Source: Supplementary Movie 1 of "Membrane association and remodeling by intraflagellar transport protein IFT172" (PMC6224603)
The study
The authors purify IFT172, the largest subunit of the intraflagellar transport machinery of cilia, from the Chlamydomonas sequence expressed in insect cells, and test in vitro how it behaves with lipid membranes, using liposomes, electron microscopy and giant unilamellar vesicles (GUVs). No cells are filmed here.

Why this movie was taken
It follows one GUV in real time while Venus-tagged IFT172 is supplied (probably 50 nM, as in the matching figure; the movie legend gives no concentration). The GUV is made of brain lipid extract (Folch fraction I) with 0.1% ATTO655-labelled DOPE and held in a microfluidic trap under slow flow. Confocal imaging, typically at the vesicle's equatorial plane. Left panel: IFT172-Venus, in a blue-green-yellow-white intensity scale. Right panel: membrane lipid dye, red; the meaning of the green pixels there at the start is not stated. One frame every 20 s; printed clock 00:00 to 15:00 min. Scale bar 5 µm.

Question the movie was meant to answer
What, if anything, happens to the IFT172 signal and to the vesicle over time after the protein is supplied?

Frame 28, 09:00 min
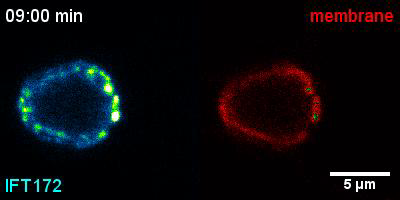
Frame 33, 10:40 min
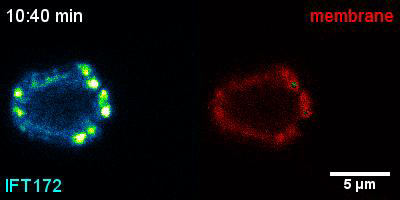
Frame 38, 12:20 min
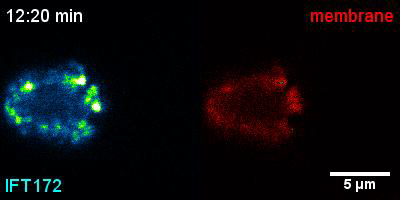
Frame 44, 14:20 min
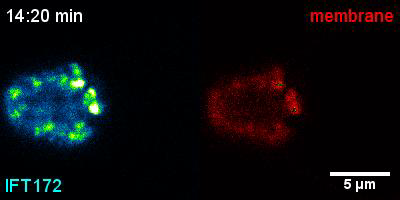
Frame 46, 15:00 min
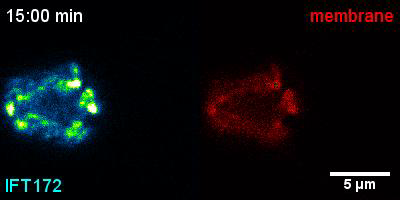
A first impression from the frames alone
The membrane lip beside the break curls outward as an IFT172-coated hook. Frames: from about 11:20 a coated protrusion extends outward past the shoulder's bright cluster. It looks like a small arc at 12:20-13:40 and a short spur at 14:00-15:00, with lipid signal in the same place. The lip across the wider gap also ends in a forked protein signal. Knowledge: some membrane-binding proteins roll free bilayer edges, and the direction of curl reports the curvature they favour. Inference: if this is a free edge, an outward curl makes the coated outer face concave. That would suggest IFT172 favours inward-bent membrane or that coated faces stick together, unlike a classical outward-budding coat. It could instead be a fold or a flattened tubule.

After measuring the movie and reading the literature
Vesicle 'hook' is an old shoulder, not outgrowth
In this one collapsing vesicle the protein-coated hook is real, but its tip hardly moves while the membrane beside it sinks inward in a narrowing trap, so it is probably the vesicle's old shoulder squeezed against the trap and does not show which way the protein bends membrane.

The main test cannot be made: the trap wall behind the hook is hidden by glare, and there is no second vesicle or 3D view. Everything below concerns one vesicle.

A giant vesicle coated by IFT172 collapses in a microfluidic trap. The first reader saw a coated hook beside a gap and asked whether a torn edge was curling outward, which would tell us the curvature IFT172 prefers.

The hook exists. From about frame 38 a spur stands above the bright shoulder cluster in protein and lipid, and in 6 of 6 frames from 41 to 46 it is far brighter than the space outside.

It does not grow outward in absolute position. The outer protein edge of the shoulder stays within 4 pixels (0.3 µm) in 23 of 23 frames, starting well before the hook appears, and the lipid edge recedes. The cluster moves inward beneath the crest, so the arc joining them shortens from 3.7 to 1.8 µm and steepens from 47 to 79 degrees. Once, when the vesicle shifts back to the right, the spur lies down and then stands again. The spur is therefore the old shoulder, not a new outgrowth.

The vesicle is being moulded. Faint lipid lines in the movie mark the trap throat, and in 10 of 10 sampled late frames both vesicle flanks sit on them. The simplest account is that the shoulder, where the trap begins to widen, remains as a corner while the rest shrinks and slides in. What holds it is untested.

One measurement goes against this. The wall slopes, and the vesicle moves along it. Relative to the outline drawn in Fig. 4b, the tip gains about 0.3 µm outward in both channels and ends outside it. The drawing is inaccurate, by about 3 pixels above and 10 below, and blur is of similar size, but I have not shown that these explain the gain. It also led me to withdraw an earlier claim that only the upper flank touches the wall.

So a pleat made by a stiff coat, or a rolling edge, remains possible at low probability. No free edge is resolved; a gap in one confocal plane may be a fold. Annexins roll true free edges, but on flat patches and, for ANXA4, in seconds.

The paper reports vesicle collapse, and in one of three examples in Fig. 4g shows membrane left along the trap walls. It does not mention this hook; Supplementary Fig. 2 shows none. The claim that IFT172 favours inward-bent membrane has no support here.

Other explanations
1. Pleat or buckle of surplus coated membrane, not set by the trap. FOR: outline area falls; the lower lip is also lumpy; the tip gains about 0.3 µm on the drawn wall. AGAINST: the vesicle is visibly moulded by the throat. UNTESTED: a free-floating vesicle. About 17%.
2. Free bilayer edge curling outward (first reader). FOR: lasting dark gap, both dyes in the spur, the same 0.3 µm gain; annexins roll real free edges. AGAINST: no advance in absolute position in 23 of 23 frames, lipid edge recedes, segment shortens, one reversal. No free edge is resolved in any of 46 single-plane frames. About 9%.
3. Outward tube, bud, or adhering small vesicle or aggregate. FOR: the paper reports small vesicles. AGAINST: continuous with the contour; no arrival seen at 20 s sampling. About 9%.
4. Display, compression or focus artefact. FOR: 8-px compression blocks and out-of-focus signal widen edges. AGAINST: both channels, 6 of 6 late frames. About 3%.

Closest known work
PMC6224603 (opened; source and nearest): same vesicle, trap, collapse and wall-lining remnants; does not mention the hook. Left as new: only the description of one shoulder persisting as a spur in one vesicle.
PMC6037701 (opened, passages): annexins fold or roll free edges of anionic supported patches. Same question; differs in real free edges, flat patches and repeats.
PMC5696365 (opened, passages): ANXA4 rolls patches within about 5 s; differs in speed and a demonstrated edge.
PMC8188222 (opened, passages): charged GUVs burst into buds and tubes from the pore rim within a few hundred milliseconds after electroporation; differs in trigger and timescale.
PMC7756778 (abstract only): GUVs deformed by microfluidic traps, with FtsZ inside.
Searches in checks returned no other paper on IFT172 reshaping giant vesicles.

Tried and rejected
Outward growth in absolute position: none in 23 of 23 frames. Outward movement relative to the drawn wall: found, about 0.3 µm, against my reading. Duplicate frames: none. Single-channel artefact: no. 'Only the upper flank touches the wall': withdrawn, because the drawn lower outline is about 10 px off the lipid line in the movie. Direct view of the wall at the crest: failed; faint lines are readable only in the throat and right of x about 102, where single columns scatter. Half-maximum crest picks failed in frames 10-16 (mainly the lower side, upper once) and in lipid in 39, 43 and 45, with 41 doubtful; fixed thresholds were used instead.

